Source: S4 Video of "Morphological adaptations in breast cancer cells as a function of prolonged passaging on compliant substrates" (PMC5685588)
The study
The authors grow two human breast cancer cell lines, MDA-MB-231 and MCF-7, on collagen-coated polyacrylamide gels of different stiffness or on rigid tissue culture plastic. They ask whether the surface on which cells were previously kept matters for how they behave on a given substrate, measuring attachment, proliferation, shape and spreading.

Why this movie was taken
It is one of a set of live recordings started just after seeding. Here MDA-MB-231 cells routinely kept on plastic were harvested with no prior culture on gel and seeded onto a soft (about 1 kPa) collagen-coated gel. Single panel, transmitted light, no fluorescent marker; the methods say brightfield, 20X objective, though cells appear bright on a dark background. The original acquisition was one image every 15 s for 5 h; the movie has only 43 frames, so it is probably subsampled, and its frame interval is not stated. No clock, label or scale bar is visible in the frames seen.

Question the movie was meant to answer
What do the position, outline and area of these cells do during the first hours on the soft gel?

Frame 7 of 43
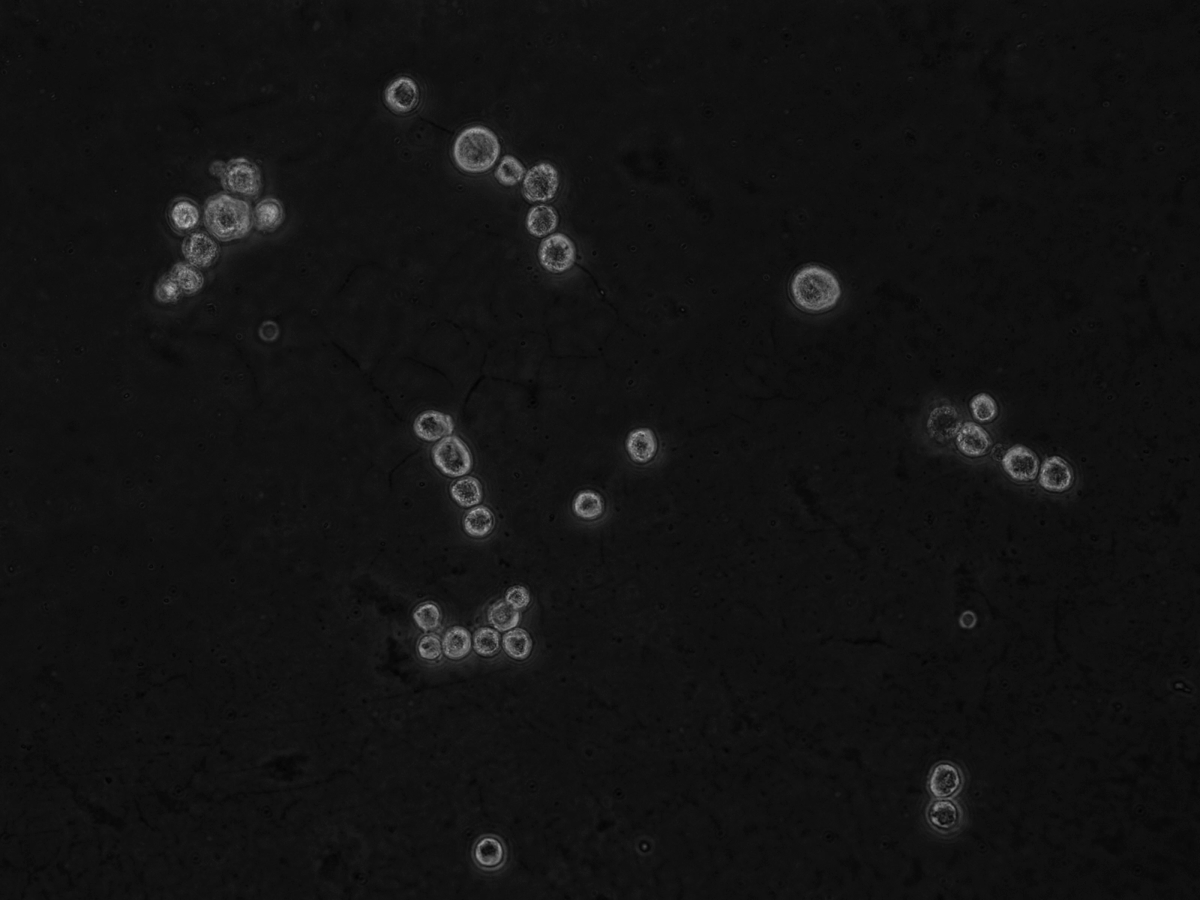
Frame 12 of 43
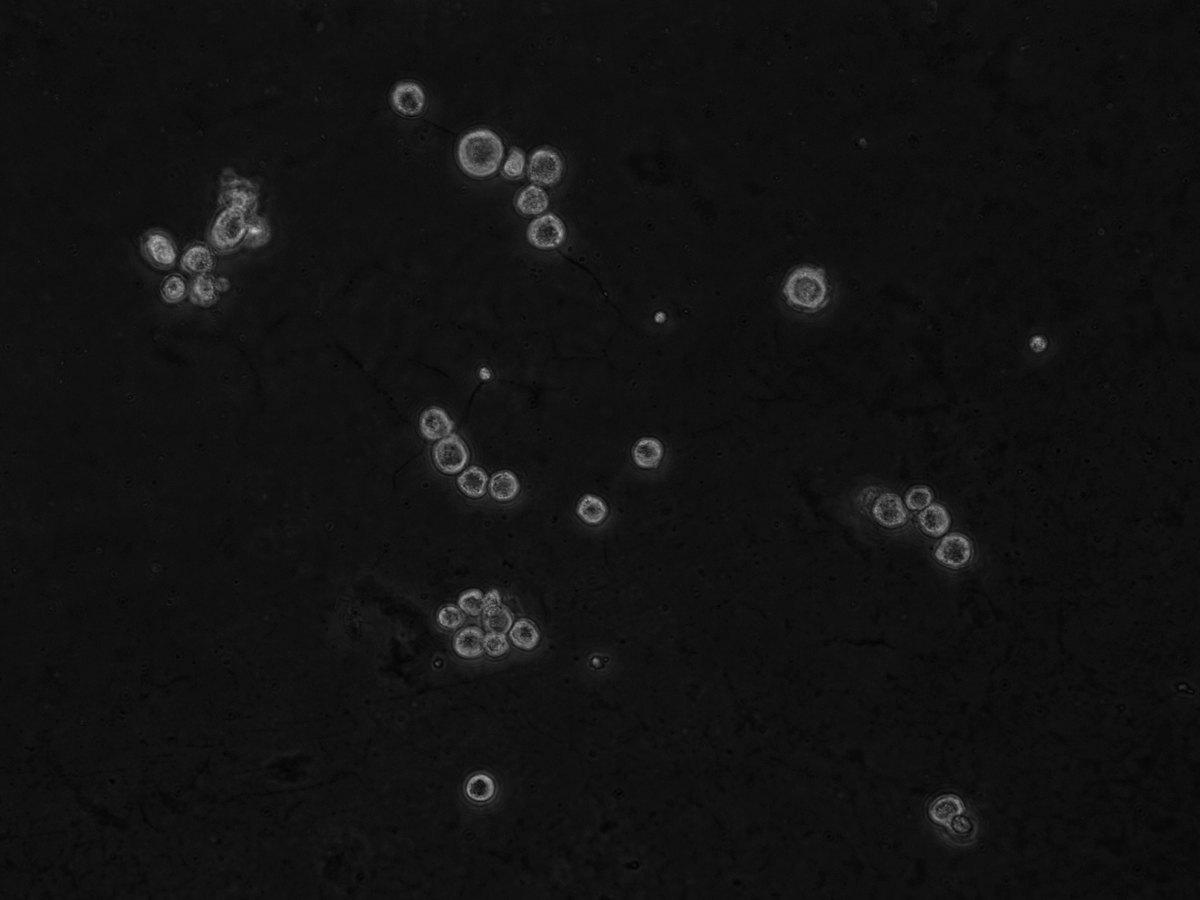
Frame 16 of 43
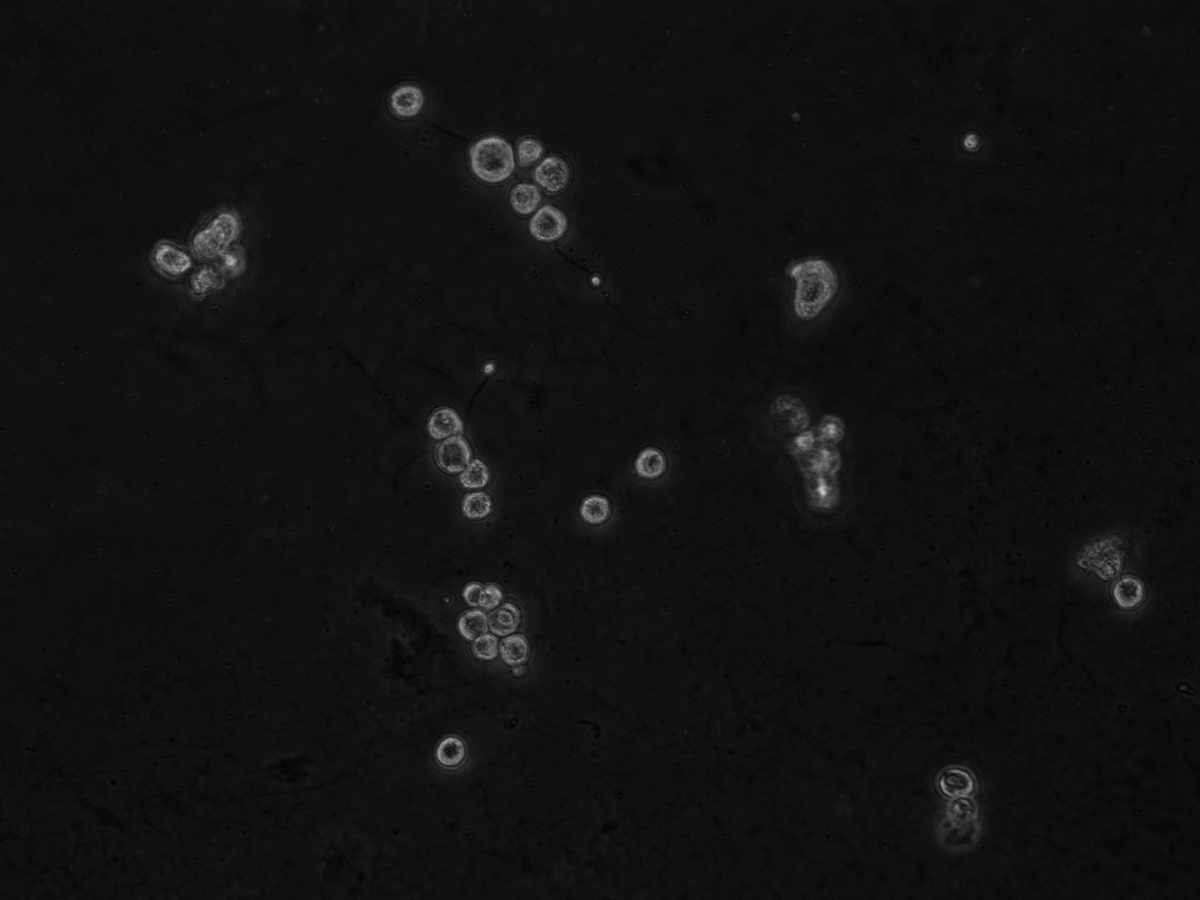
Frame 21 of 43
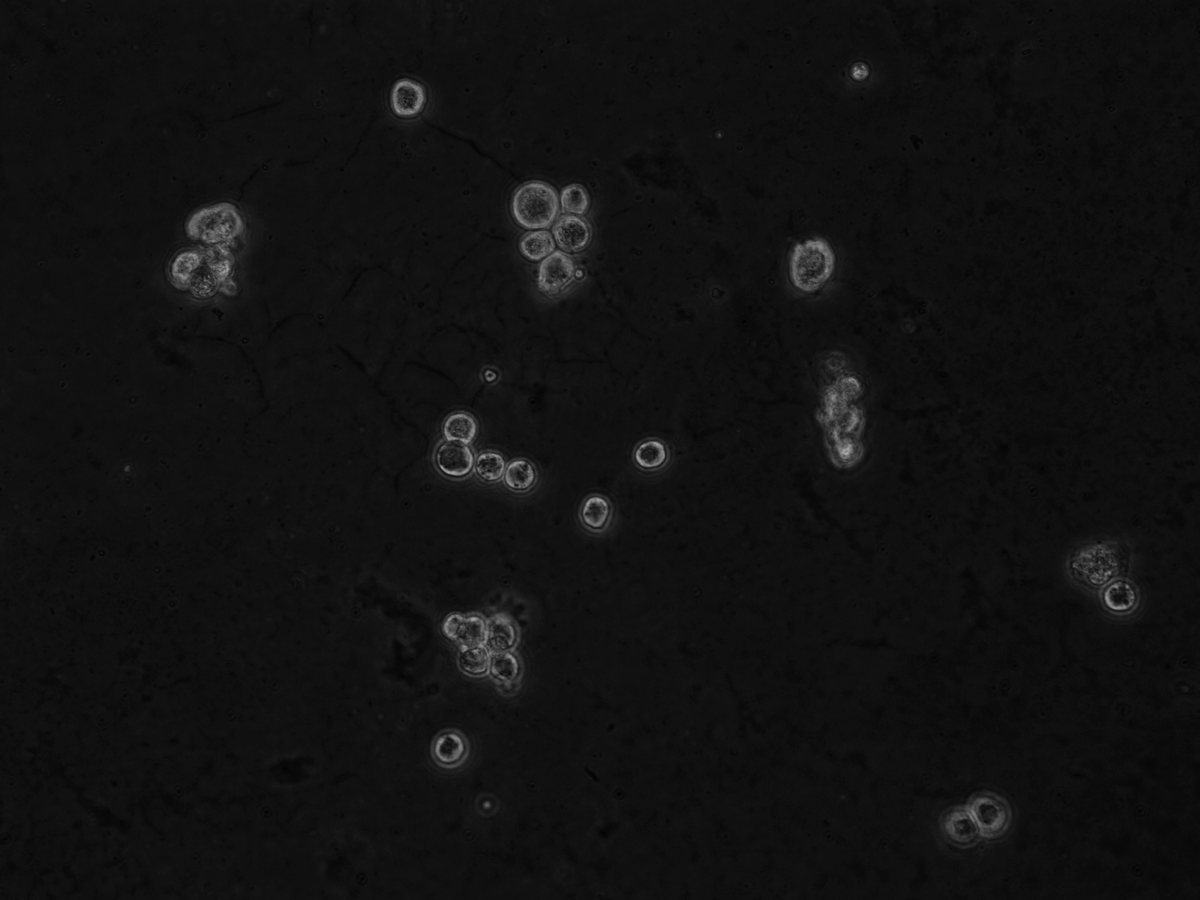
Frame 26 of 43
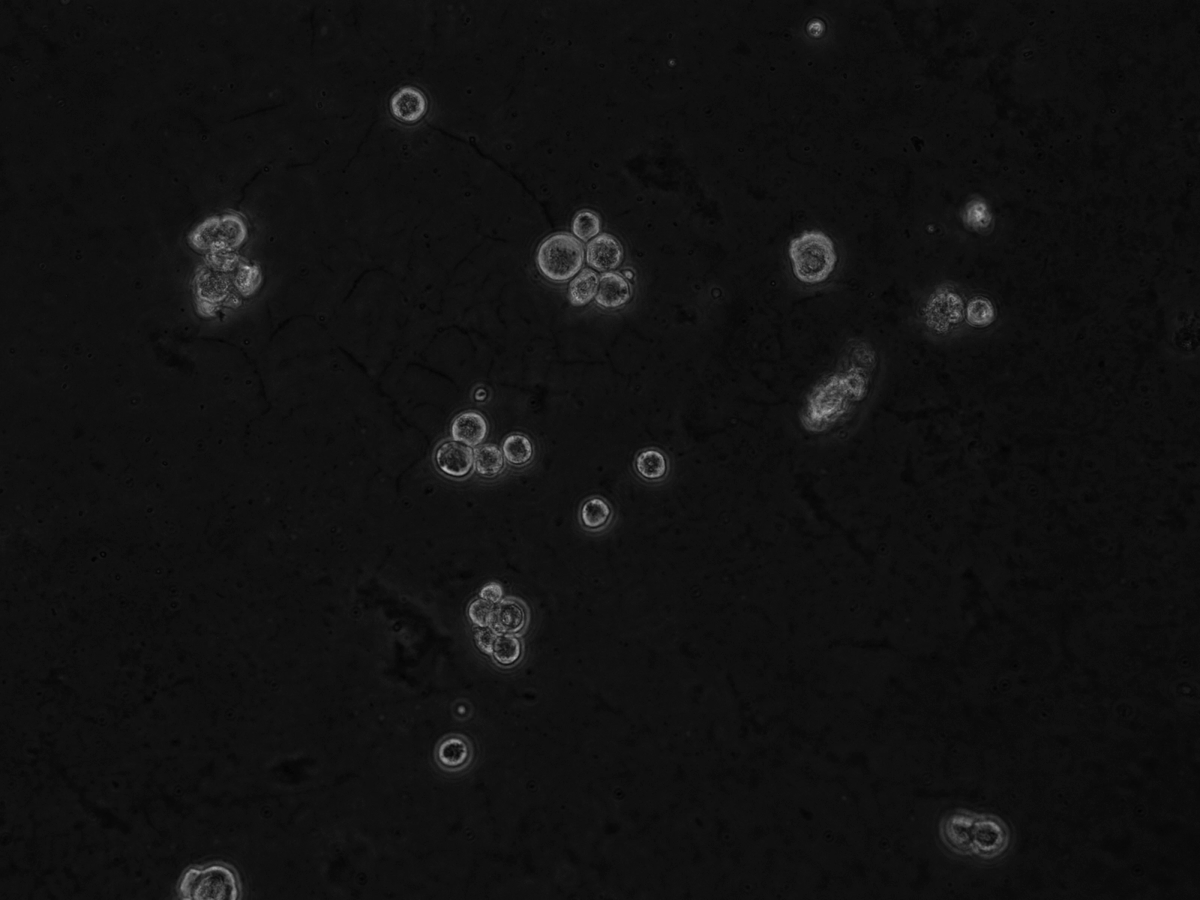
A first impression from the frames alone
A cell clump moves along a dark line while a particle on the same line moves the opposite way to meet it. Seen: the clump's large cell shifts roughly two of its own diameters along the line, away from the upper lone cell, between about frames 12 and 22, then stops. In the same interval the particle sitting on the line shifts toward the clump and docks by frame 20. Freely moving particles elsewhere drift mostly the other way, toward the upper left. The notes treated this as a short move that slow drift could explain, and opposite motion on one line is harder to get from a single current. Inference: the clump could be hauling on a collagen strand or crease, or reeling in a tether, so compact cells that never spread might still exert traction. A local eddy, or a groove guiding loose bodies, remains possible.

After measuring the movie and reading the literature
Loose cell clump slides along gel surface line
In one event, a clump of five rounded cancer cells slid along a fixed dark line on a soft gel and met a drifting speck there; where it could be tested the line and the gel beside it did not follow, so nothing shows that the cells were pulling, though what moved them is unknown.

What cannot be tested comes first: this movie has no flow, height or adhesion measurement and no inert-body control, so the force on the clump is unknown. Everything here is one event.

On this soft gel the cells stay round, and several sit along a thin dark line from the first frame. Between frames 12 and 23 a five-cell clump moves about 102 px along it, more than two diameters of its largest cell, and stops. A small particle moves the other way and is in contact by frame 20. The observation is there, with one correction: the particle was not on the line at frame 12. It drifted in, landed at 13, paused, and travelled only 40-45 px along the line.

I cannot attribute its travel to a common current. Of 11 other tracked objects, 2 moved up and left by more than 10 px, and the lone cell among them moved while the particle paused. So the two opposed motions remain without a measured driver.

The pulling idea does make predictions. A hauled strand should carry its marks: the speck on the line stayed within 1 px through frame 19 while the particle crossed it, and the tail stayed within 1 px to frame 23. One upper-line patch disagreed by 4 px at frame 23, though the enlarged line looks unchanged. Strained gel should shift: in frames 20-23 it did not beyond the floor of about 0.2 px, and an injected 3 px deformation was recovered. Comparisons across focus changes gave about 1 px near the clump, including 0.83 px along the line late on; frames 17-20 have no clean test. Strain beneath cells is invisible to this method.

I favour passive sliding of weakly attached bodies on a fixed surface feature, at about 65%. Another small body shuffles both ways on the same line without touching a cell, by eye. Against it, several clump cells swing off the line at frames 8-16, and the clump moves opposite to the free particle. Active crawling stays possible at about 25%, helped by a brief pointed edge on the front cell.

None of four other movies showed the convergence, but none offered a comparable line; shifts of rounded groups occur in S2 and S8. The source paper notes weakly attached clusters but, in the passages and live-imaging figures opened, not this event. Known active or elastic cell attraction is neither needed nor shown. The use is a caution: a position change here need not be migration.

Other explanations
1. The clump crawls or rolls actively along the line with little gel strain (about 25%). For: it moves against the free particle, is the largest shift of the 8 objects tracked automatically in 12-23 (103 px, next 46), and its front cell looks pointed with a thin skirt at frame 21. Against: cells stay round, motion is stop-go with steps back, and the skirt is seen in one or two frames. 2. A separate invisible tether reels the particle in (about 6%). For: its last steps (17-19) are toward the clump, and no common current explains their timing. Against: it landed at frame 13, paused at 14-17, and no tether is visible. 3. Clump hauls a collagen strand that is the dark line (about 2%). Against: speck and tail fixed to 1 px while the particle crosses the speck. For: the upper-line patch was off by 4 px at frame 23, though a patch on a straight line can slide in matching and the magnified line looks unchanged. 4. Gel traction draws them together (about 2%). Against: no clear near-field shift in 20-23, with a working positive control. For: about 1 px near-field residuals in the comparisons that cross focus changes. Frames 17-20 have no clean gel test; strain beneath cells or below about 0.3 px is not excluded. 5. Stage drift or splice: excluded as cause; background shift is a few px.

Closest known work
Nearest opened: PMC5685588 (source): same cells and gel, clusters with weak matrix attachment; says nothing of lines or displacement in the passages read. PMC8077938 (opened at passages): model of cell-cell attraction through soft-substrate deformation, motivated by endothelial cells on polyacrylamide; same setting, but it needs traction and gel strain, not detected here. PMC10483614 (opened at passages): MDA-MB-231 and other clusters actively coalesce in 3D matrix over days with actin-rich protrusions; same line and merging, different dimension, time and mechanism. PMC10336752 and PMC5799209 (abstracts only): creases in compressed or swelling gels, a possible origin of the line. Left over as new: only this single unexplained clump displacement along a line, not a mechanism. Nine searches, titles and abstracts.

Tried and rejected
Template tracking of the second small body (locked onto the line's kink); connected-component tracking of the line particle after frame 19, which jumped to other objects; Hough picks of the large cell at some frames such as 29; gel comparisons across focus changes; step correlations as a test of common shaking (about -0.4 to 0.4). Withdrawn from my first draft: that the particle followed a general drift (only 2 of 11 objects did, and the timing differs).

